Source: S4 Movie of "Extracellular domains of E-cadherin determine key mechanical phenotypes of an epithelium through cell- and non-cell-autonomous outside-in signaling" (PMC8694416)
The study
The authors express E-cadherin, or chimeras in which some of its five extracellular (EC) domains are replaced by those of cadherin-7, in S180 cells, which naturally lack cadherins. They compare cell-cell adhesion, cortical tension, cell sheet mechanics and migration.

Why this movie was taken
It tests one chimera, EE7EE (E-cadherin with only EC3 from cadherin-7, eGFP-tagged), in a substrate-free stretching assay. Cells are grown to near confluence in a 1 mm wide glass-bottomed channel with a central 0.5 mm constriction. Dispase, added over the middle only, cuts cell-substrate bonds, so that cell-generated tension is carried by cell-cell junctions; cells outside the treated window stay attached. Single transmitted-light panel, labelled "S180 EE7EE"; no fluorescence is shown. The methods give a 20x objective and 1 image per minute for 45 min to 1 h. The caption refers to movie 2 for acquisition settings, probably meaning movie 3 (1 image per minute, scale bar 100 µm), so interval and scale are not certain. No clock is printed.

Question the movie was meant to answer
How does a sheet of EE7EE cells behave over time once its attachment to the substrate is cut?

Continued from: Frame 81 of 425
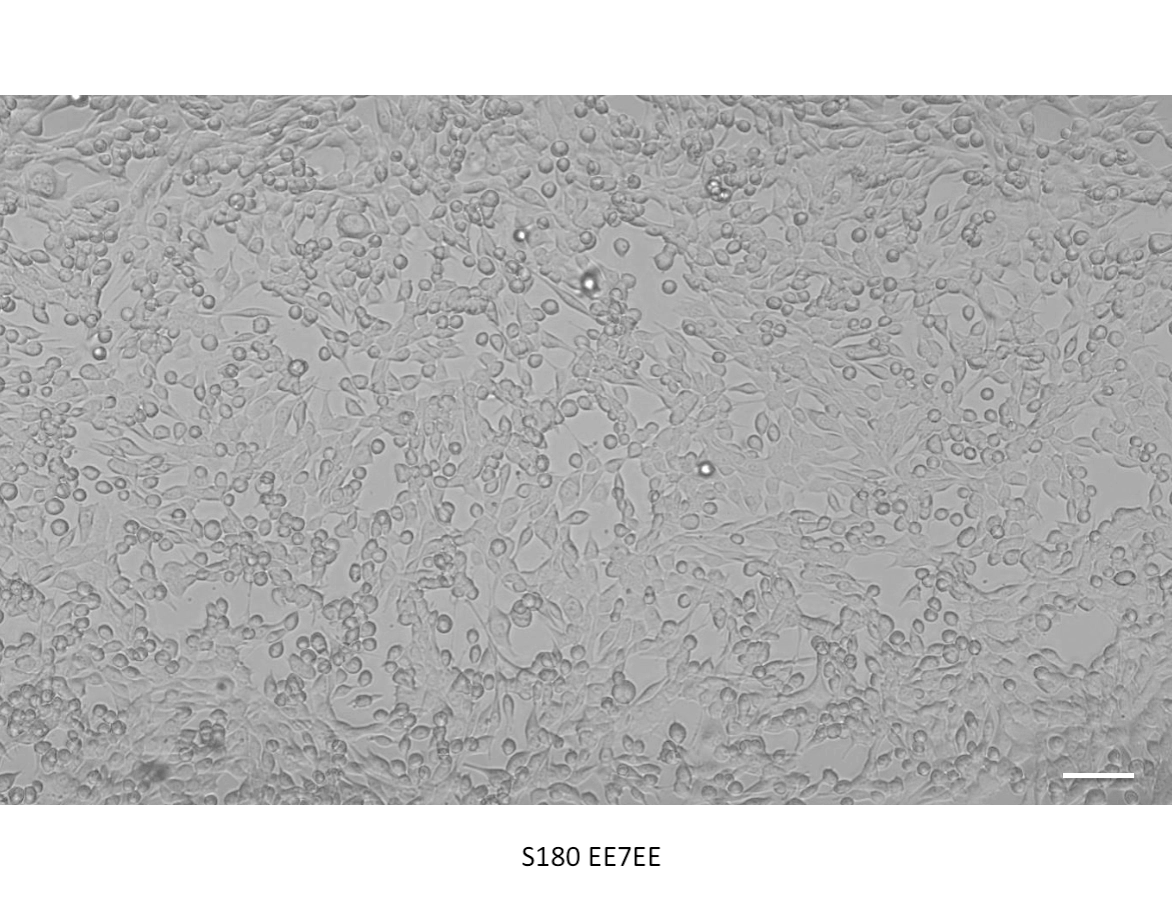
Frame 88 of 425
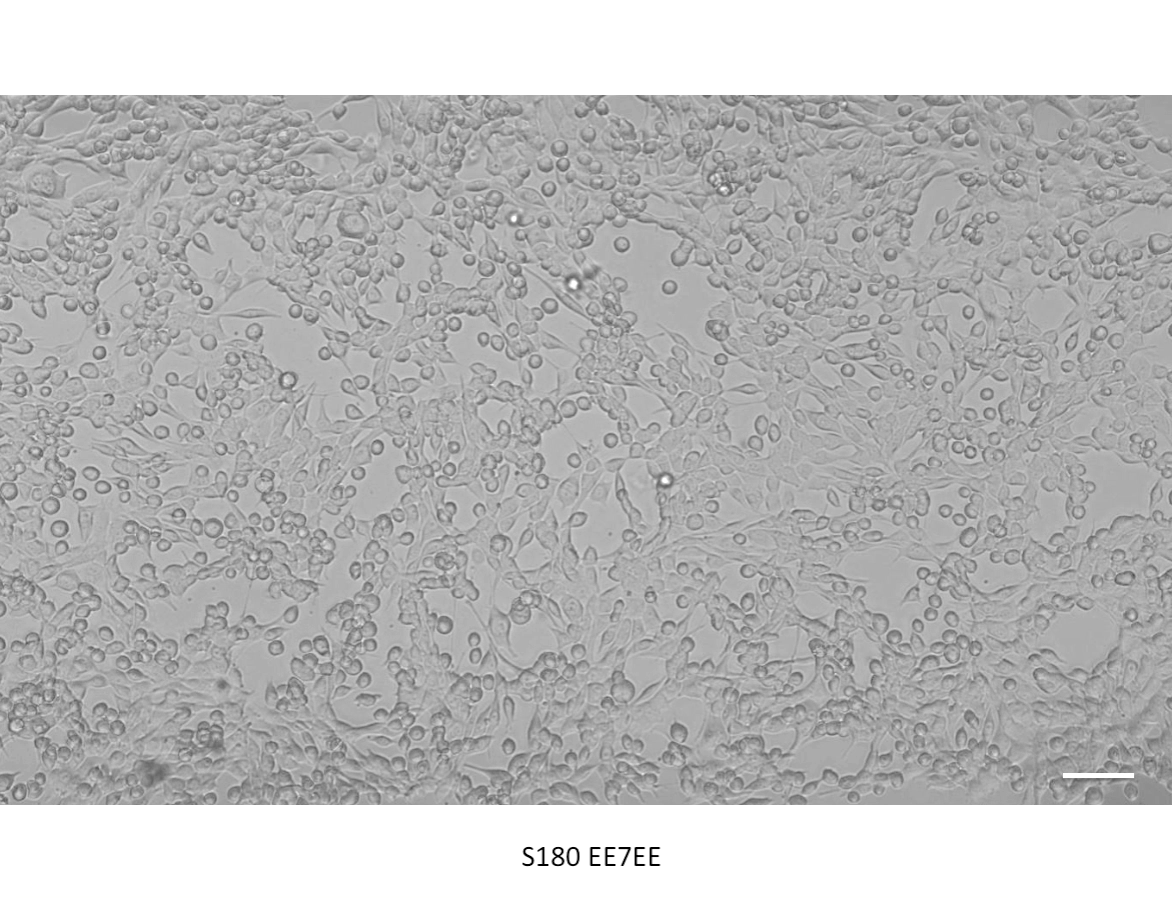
The layer is breaking up further, from a loosely joined sheet towards a network of cell chains and clusters around bare glass. Gaps widen again across the field. Next to the chain bordering the central patch, a narrow slit of bare glass widens into a hole as the cells on its far side draw back, and thin margins below it retreat. Dispase is probably still releasing matrix anchorage, letting actomyosin draw thin margins back towards the cell bodies.

In a wide upper gap, a pear-shaped cell with no obvious neighbour becomes round without shifting. Some of the opening is therefore retraction by single cells and need not mean that EE7EE junctions broke. That cell and a round one nearby stay put while the brightest cells move about 20–60 µm, if the bar is 100 µm, so some substrate attachment probably remains. The chain along the central patch also keeps its contacts, and a thin bridge of spindle-shaped cells still crosses the patch's lower edge, consistent with EE7EE adhesion, though the load on them is unknown. No collective recoil is visible.

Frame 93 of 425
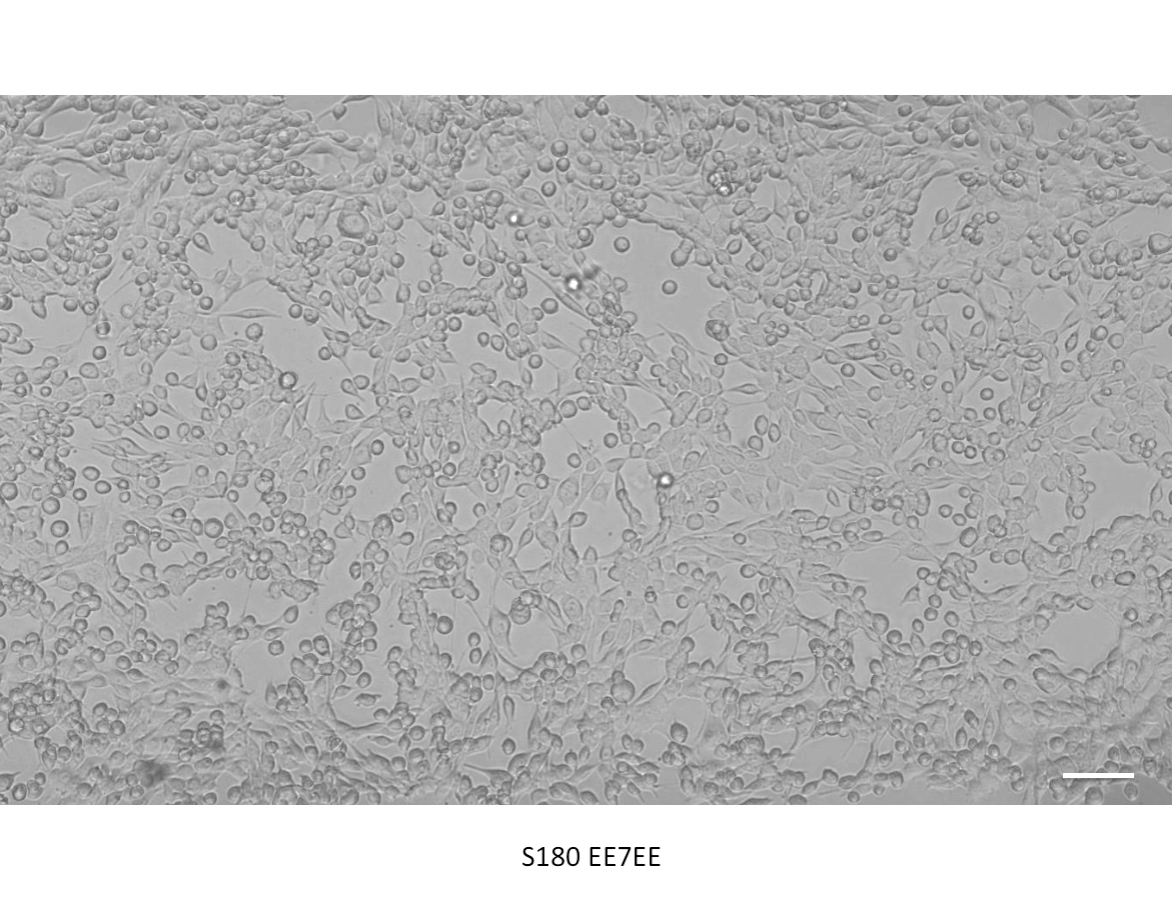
The layer shows no visible change over this interval. The chains and clusters keep their contacts around the gaps, the newly rounded cell in the wide upper gap keeps its shape, and the brightest loose cells, which moved by tens of micrometres at the last step, have not moved at all. As in the earlier still stretches, one recorded image is most likely being held, so little or no biological time has passed.

The chain beside the central patch and the thin cell bridges between gaps therefore gain no further credit for holding: their persistence here tests neither EE7EE adhesion nor the remaining matrix anchorage. The last note's picture, a network loosening as single cells and margins retract without collective recoil, remains the latest evidence.

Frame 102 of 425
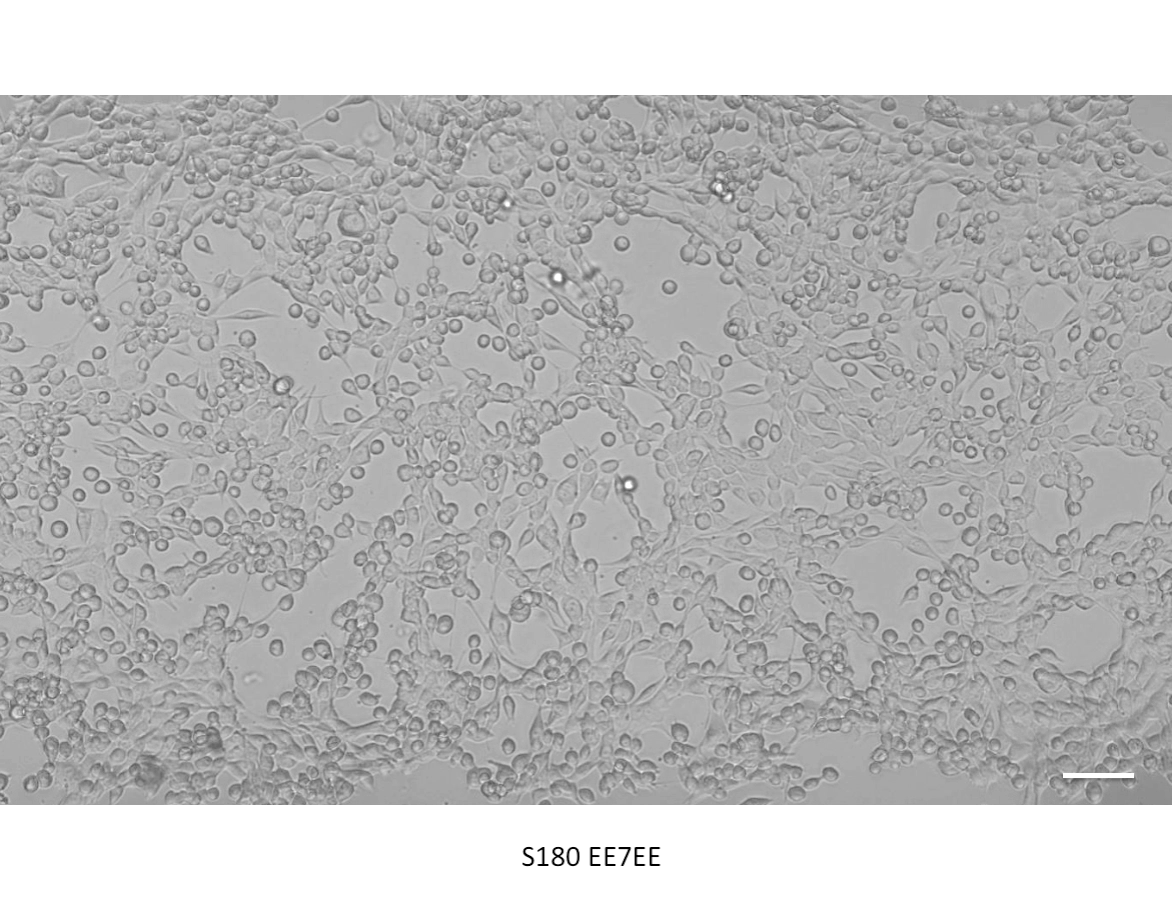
The sheet now shows its first clear collective retraction. Along one long border, probably beside a channel wall, the cell band has pulled inward by roughly 50 µm, if the bar is 100 µm, leaving scalloped bare glass. Cells there move in with their neighbours and pack more densely, and smaller bare strips appear at the opposite border. Dispase has probably freed enough edge anchorage for actomyosin tension to shorten the layer across its width, and contacts between cells, plausibly EE7EE junctions, pass at least some of that pull along.

Inside, gaps still widen and one link fails: the thin bridge of spindle-shaped cells across the central patch parts, its two ends draw about 20 µm apart and become rounder, and the patch merges with the hole beside it. The cells along the far rim draw back by about 10–15 µm, and the chain that hung from the bridge swings, its lower end moving as far while its upper end stays. This suggests that the bridge was under tension; whether a junction or a thin process gave way cannot be seen. Two isolated round cells in the wide upper gap stay put, so release from the glass is probably incomplete. The retraction comes as one abrupt step, so its speed remains unknown.

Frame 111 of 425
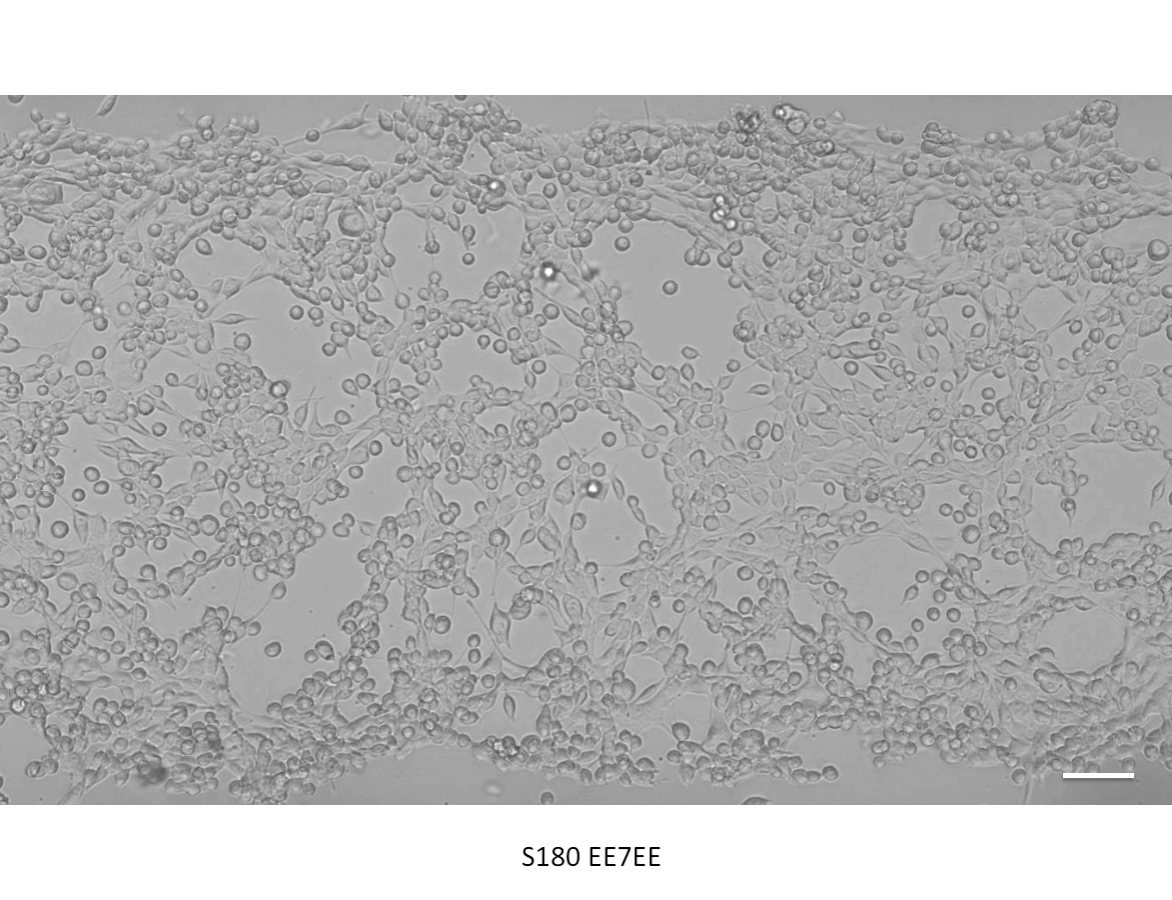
The sheet is now shortening from both long borders. The border that had shown only small bare strips has pulled inward by roughly 30–50 µm, if the bar is 100 µm, while the opposite edge retreats further in places. Dispase has probably freed much of this margin, letting actomyosin draw it in. A thin strand still reaches outward across the bare glass, probably a remaining attachment.

The band between the newly freed border and the wide upper gap becomes narrower and denser because its outer cells move in while the gap's rim hardly shifts. Many cells there lie parallel to the edge, and some bunch into knobs. Coherent movement supports the view that contacts, plausibly including EE7EE junctions, transmit pull locally. Yet the two isolated round cells in the gap stay put, and another gap nearby widens as its bordering cells compact. Tension is thus gathering cells into bands and chains around gaps, rather than contracting one continuous sheet. No band snaps here.

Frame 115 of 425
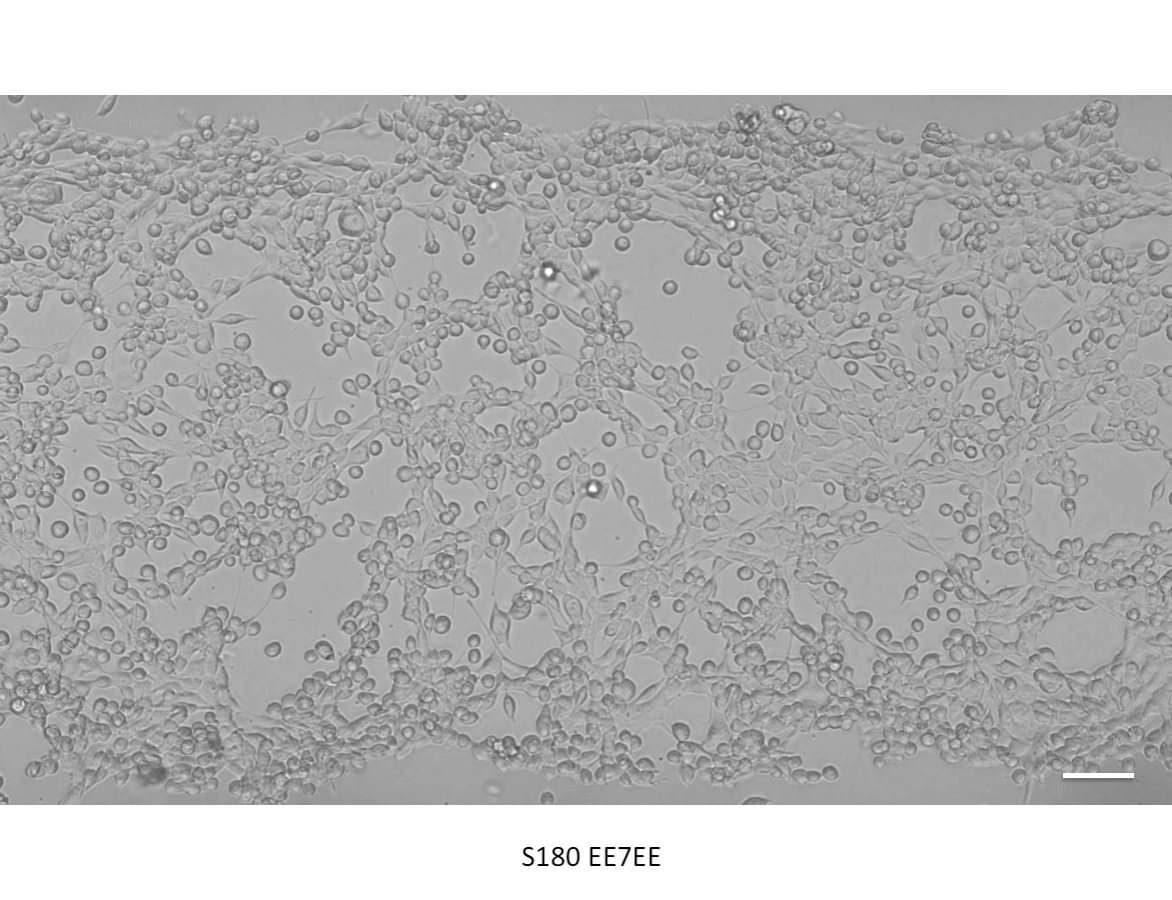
The shortening layer shows no visible change over this interval. Both retracted borders, the dense bands behind them and the smooth-rimmed gaps keep their outlines, and the thin strand still reaches out across bare glass. The brightest loose cells, which usually shift by tens of micrometres between recorded images, stay exactly in place as well. As in the earlier still stretches, one recorded image is most likely being held, so little or no biological time has passed.

The pause therefore does not show that actomyosin pull has come into balance with the remaining anchorage, and the bands and thin cell bridges around the gaps gain no further evidence that their contacts, including any EE7EE junctions, can bear load. The inward pull from both long borders, with cells gathering into bands around gaps, remains the latest evidence on the layer's state.

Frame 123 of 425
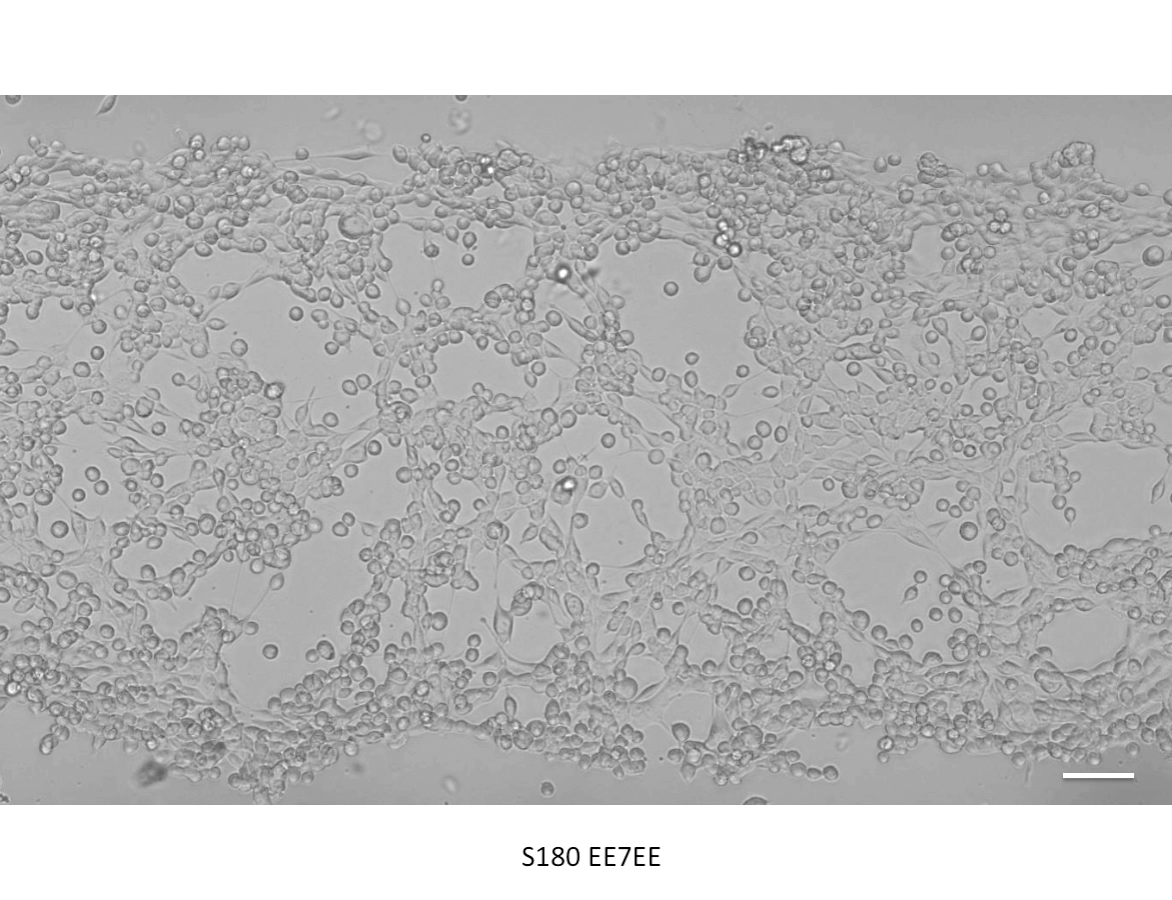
The sheet keeps shortening across its width, and the pull now reaches deeper. Along the upper border the band retreats again by about 30–50 µm, if the bar is 100 µm, and cells outlined against the glass pile into thicker knobs. The thin strand that reached outward there is gone from view, so that probable last anchor has likely released. The lower border also draws in, mainly toward one end.

The rim of the wide upper gap, which hardly shifted before, now moves inward by roughly 25 µm with the band. One of the two isolated round cells stays put and the rim reaches it; the other remains alone. The band thus slides past cells still held to the glass. Neighbours moving together across its width strengthens the case for load-bearing contacts, plausibly EE7EE junctions, although actomyosin in each cell adds pull. The bright trio travels with the band, so it is probably attached. The chains around the central patch barely move, consistent with remaining anchorage there, and none visibly snaps.

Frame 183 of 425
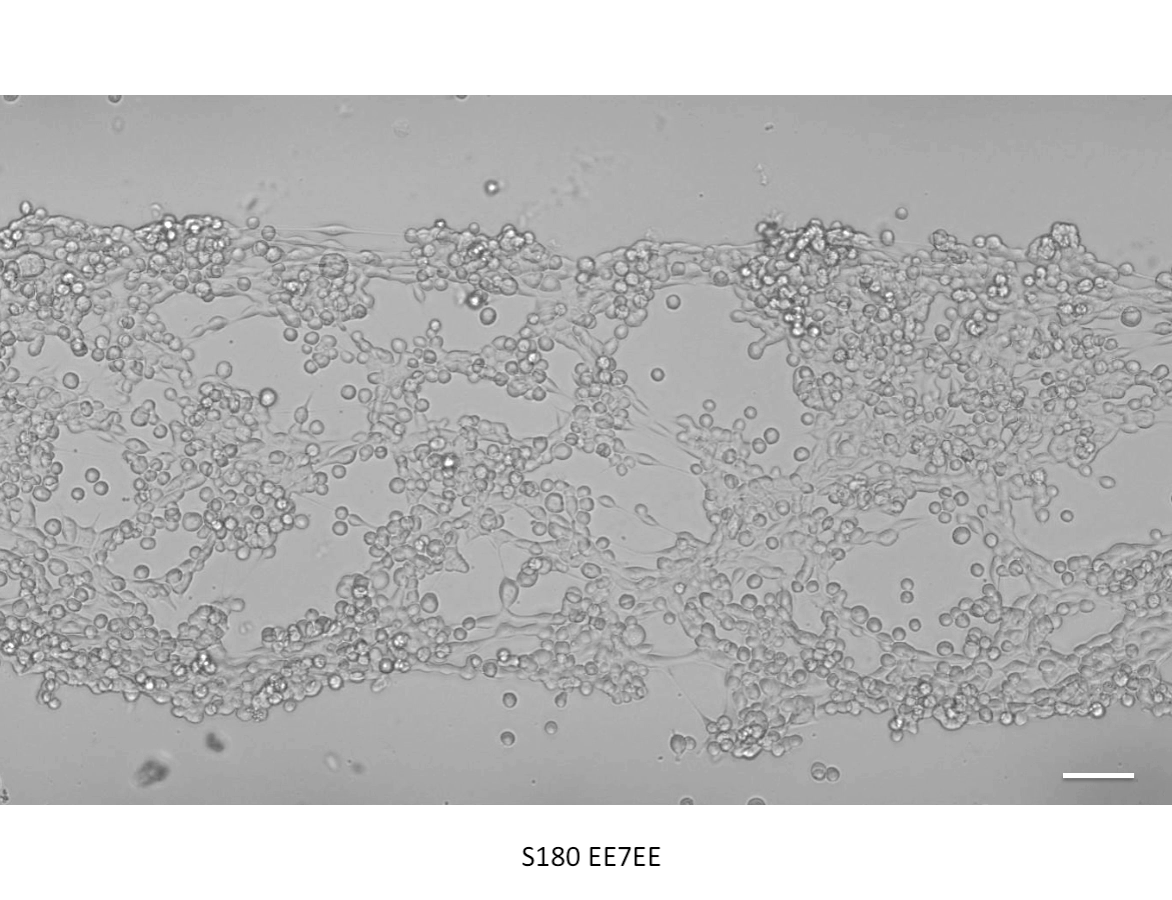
The sheet keeps narrowing as a network, drawing in step by step from both long borders. The upper border moves in by about 80–130 µm and most of the lower one by roughly 50–100 µm, if the bar is 100 µm. Cells heap into rounded knobs, joined by thin, straightened cords that probably carry tension along the channel. Beside the wide upper gap, the dense knob also moves lengthwise as the gap's side wall draws away by about 60 µm. Cells between this gap and the one below become a slender bridge of spindle cells: its contacts, plausibly EE7EE junctions, stretch but hold.

Adhesion is not uniform. At the lower border, the thin rim of a small hole gives way, opening a notch crossed by fine strands, and a pair of cells stays behind beside a lagging clump. Residual substrate anchorage there probably exceeded cell-cell adhesion, although loss of a weakly joined cell could look similar. The central chains now deform too, suggesting wider release from the glass.

